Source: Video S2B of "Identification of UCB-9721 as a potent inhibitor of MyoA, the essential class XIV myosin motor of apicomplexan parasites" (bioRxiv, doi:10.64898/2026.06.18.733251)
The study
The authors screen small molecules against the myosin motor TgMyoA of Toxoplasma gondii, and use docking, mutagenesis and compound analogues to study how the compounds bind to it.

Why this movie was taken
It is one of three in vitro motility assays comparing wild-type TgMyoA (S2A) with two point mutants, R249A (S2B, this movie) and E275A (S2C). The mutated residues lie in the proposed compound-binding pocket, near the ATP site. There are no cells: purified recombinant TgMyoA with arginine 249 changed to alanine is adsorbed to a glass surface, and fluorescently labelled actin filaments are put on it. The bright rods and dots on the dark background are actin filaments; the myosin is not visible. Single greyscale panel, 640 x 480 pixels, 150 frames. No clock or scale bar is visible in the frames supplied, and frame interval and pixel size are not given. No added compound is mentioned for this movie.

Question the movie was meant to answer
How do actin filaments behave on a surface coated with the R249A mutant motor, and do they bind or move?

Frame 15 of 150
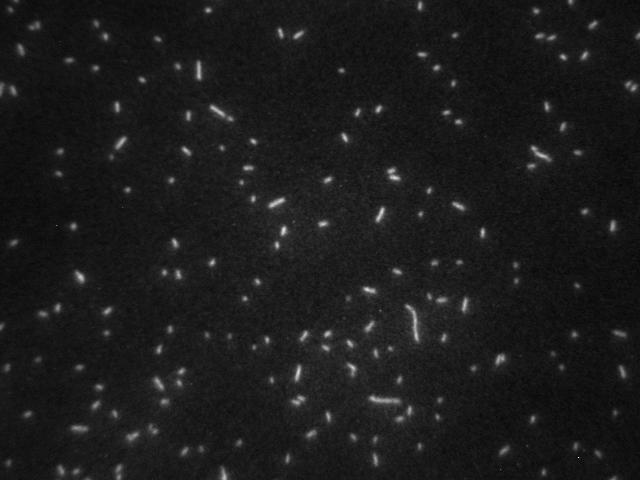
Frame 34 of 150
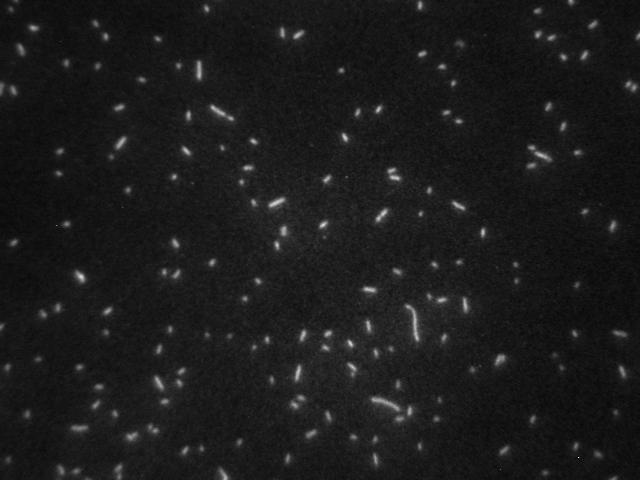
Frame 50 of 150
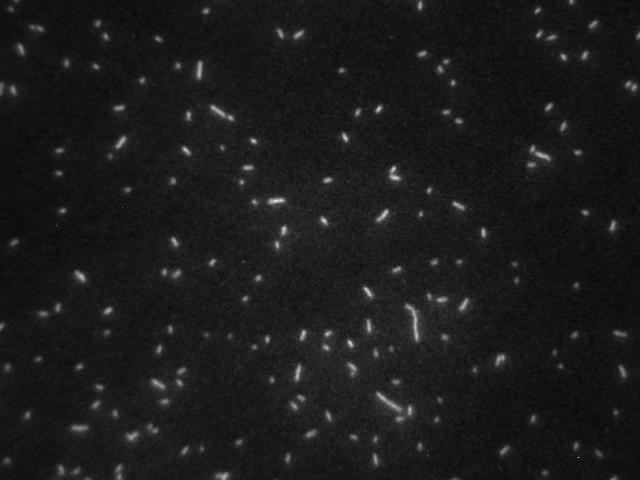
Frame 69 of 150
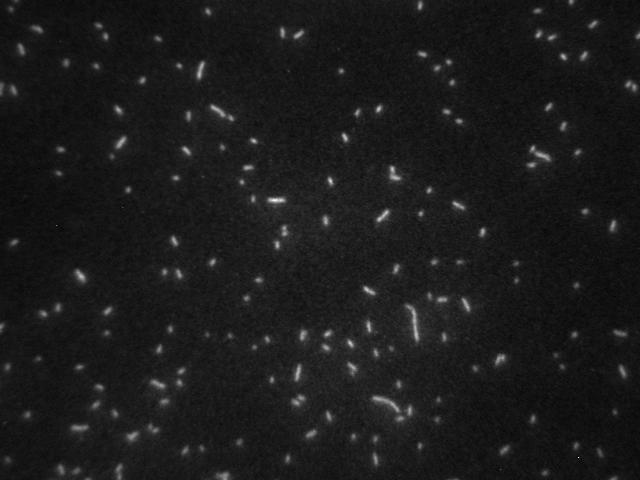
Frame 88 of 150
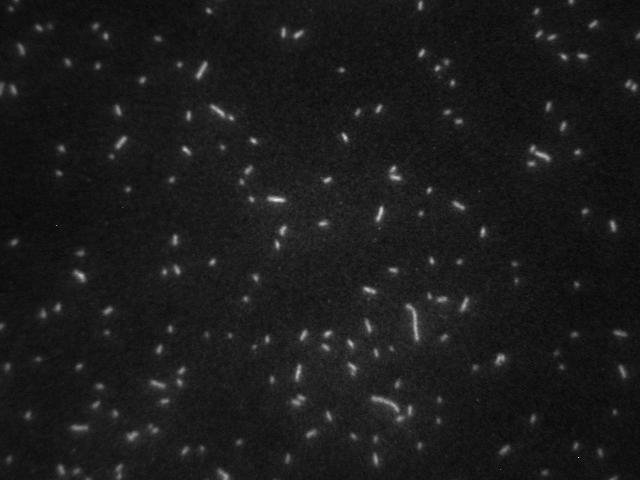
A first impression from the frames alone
Two rods leave a held angle, fluctuate for tens of frames, then return to almost the same angle and stay. Seen: the upper rod is steep and steady through frame 22, rocks at flatter, varying angles in frames 26-77, then is steep again by 81 and holds to frame 150. The rod by the bent filament lies at a shallow tilt through about frame 47, is steeper and variable in 50-81, then is back near its original tilt from 86 onward. Inference: a single swivel would not remember an angle. Return to the same orientation suggests a second tether fixed on the glass that lets go and recaptures the filament at the same place. This adds to the notes, which describe holds forming and breaking but not return to the original angle. It makes these rods possible single-bond reporters of R249A attachment. The similar timing of the two returns is probably coincidence.

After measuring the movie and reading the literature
One pinned actin rod revisits two held angles
On glass coated with a dead mutant motor, one of the two actin rods named stays pinned at one end while its other end swings loose and is held twice at each of two positions; the other rod does not show this, and across the field such returns are not reliably more common than chance.

Does a motor with no gliding speed still let go of actin and catch it again? The first reader proposed that two rods on R249A-coated glass leave a held angle, rock, and return to it. The controls that would tie this to the motor (bare glass, no nucleotide, an ATP series) do not exist among the movies, and the test against chance across the field came out mostly negative. I measured angle, centre and intensity of isolated rods in all 150 frames, and the ends of the upper rod.

One of the two rods shows a return. The upper rod's lower end stays put while its upper end swings on an arc. It is held at 64.3 deg, rocks between 26 and 55, is held at 71.1, slips, is held at 65.0, and then at 72.1. Holds have SD near 1 deg; the free phase has SD 7.9. So the first return was about 7 deg off, the old angle came back later, and each of two positions was used twice. The rod did not hold steadily to frame 150.

The second rod does not support the claim. It was already rocking in frames 1-47 (SD 6.7 deg) and was held only from 86 on, near the middle of its early range.

Is return common? Plateaus separated by a real excursion returned within 5 deg in 7 of 21 cases, against 5.3 expected. Over all settings, 2 of 30 tests reached p<0.05, uncorrected. Power was good only if at least 40% of re-holds used the same place, so rare memory is not excluded. Surrogate series also reached similar held fractions (p=0.12 and 0.14), so holds alone do not prove a discrete bond.

For the upper rod the best explanation is one lasting attachment near an end plus intermittent second contacts at fixed places (inference, about 0.55). Whether the contact is the mutant motor is untested. A drug-inhibited wild-type movie has one loosely similar rod among nine, with a small excursion. The loose rod is itself confined, its angle spread saturating within about 8 frames, so an elastic or multi-point tether remains possible. Methylcellulose, used in the related PfMyoA assay, could slow it. 'Single-bond reporter' is unsupported.

The preprint reports R249A as inactive and binding similar actin to wild type, with speed 0.0; figure 6 omits it. The nearest opened paper, PMC5524339, has a non-moving myosin mutant that holds actin, without angle analysis in the passages read. Pivoting on surface attachments is long known (memory). What remains is one filament with two revisited positions: modest, and not yet evidence about the motor.

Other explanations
1. Confined wandering under an elastic or multi-point first tether, with no discrete second site: about 0.25 for the upper rod, about 0.5 for the second. For: surrogates produce similar held fractions; in the free phase the mean-square angle saturates by about 8 frames (141, then 138, against twice the variance, 123.5 deg^2), so even the loose rod is confined. An elastic swivel can remember an angle, so the first reader's premise is not strictly right. Against: the sharp fall in SD to about 1 deg and two separate tight levels in the upper rod.
2. Chance return in a narrow range: about 0.2 for the upper rod, about 0.5 for the second. An A-B-A-B match this close has chance 0.0013 if levels are uniform over 49 deg, 0.007 over 20 deg; but the rod was picked from 46 and the tolerances were set after seeing it, so with that selection the match is not decisive.
3. Non-motor contact (glass, protein coat, rough spot, clustered motor): not an alternative to the geometry but to the motor reading; cannot be separated here.
4. Methylcellulose: 0.5% in the related PfMyoA assay; its use here is inferred. It could slow rocking but would not set repeated positions.
5. Drift, splicing or bleaching: excluded as the cause; intensity CV about 6%.
Probabilities 1 and 2 overlap and are judgements.

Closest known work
Nearest opened: PMC5524339 (passages). Same: a myosin mutant with virtually no motility that holds actin on glass. Differs: Dictyostelium G680V mixed with moving HMM; measures intermittent sliding and mentions thermal bending; no angle analysis in the passages returned. What is left as new: one R249A filament whose free end is held twice at each of two positions.
PMC10185354 (passages): earlier TgMyoA study, same type of assay at 10 frames/s; speed and fraction moving only in the passages read.
PMC5702669 (passages): PfMyoA assay with 0.5% methylcellulose and blocking of ATP-insensitive heads; no pivoting in the passages read.
PMC3887004 (passages): electrostatic loop-2 tether of myosin IX to actin; a tether, not a returning angle.
PMC6494787 (passages): removal of dead heads in motility assays; no pivoting in the passages found.
PMC12056559 and PMC3180451: titles and abstract openings only, not opened (pinned filaments in simulated gliding; myosin V diffusion on microtubules).
From memory, not tested: filaments pivoting about one surface motor, and the elastic swivel of single kinesins, are classic observations.

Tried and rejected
Drift, repeated frames and bleaching as causes: rejected. A first all-pairs test gave p<=0.001 at all three tolerances, but it counted neighbouring fragments of one hold as returns; requiring an excursion removed most of the effect, so it is not relied on. Surrogates: did not show that holds need a discrete process. 'A single swivel cannot remember an angle': rejected as a premise. Pivot fits for the upper rod shift between phases (offset 5.0, 7.1, 4.6 px), which weakens a strict single-pivot model, although the fit is poorly determined when the rod is held. Similar timing of the two returns (about frames 79 and 85): two events only, not tested. Wild type and DMSO as negative controls: not usable.

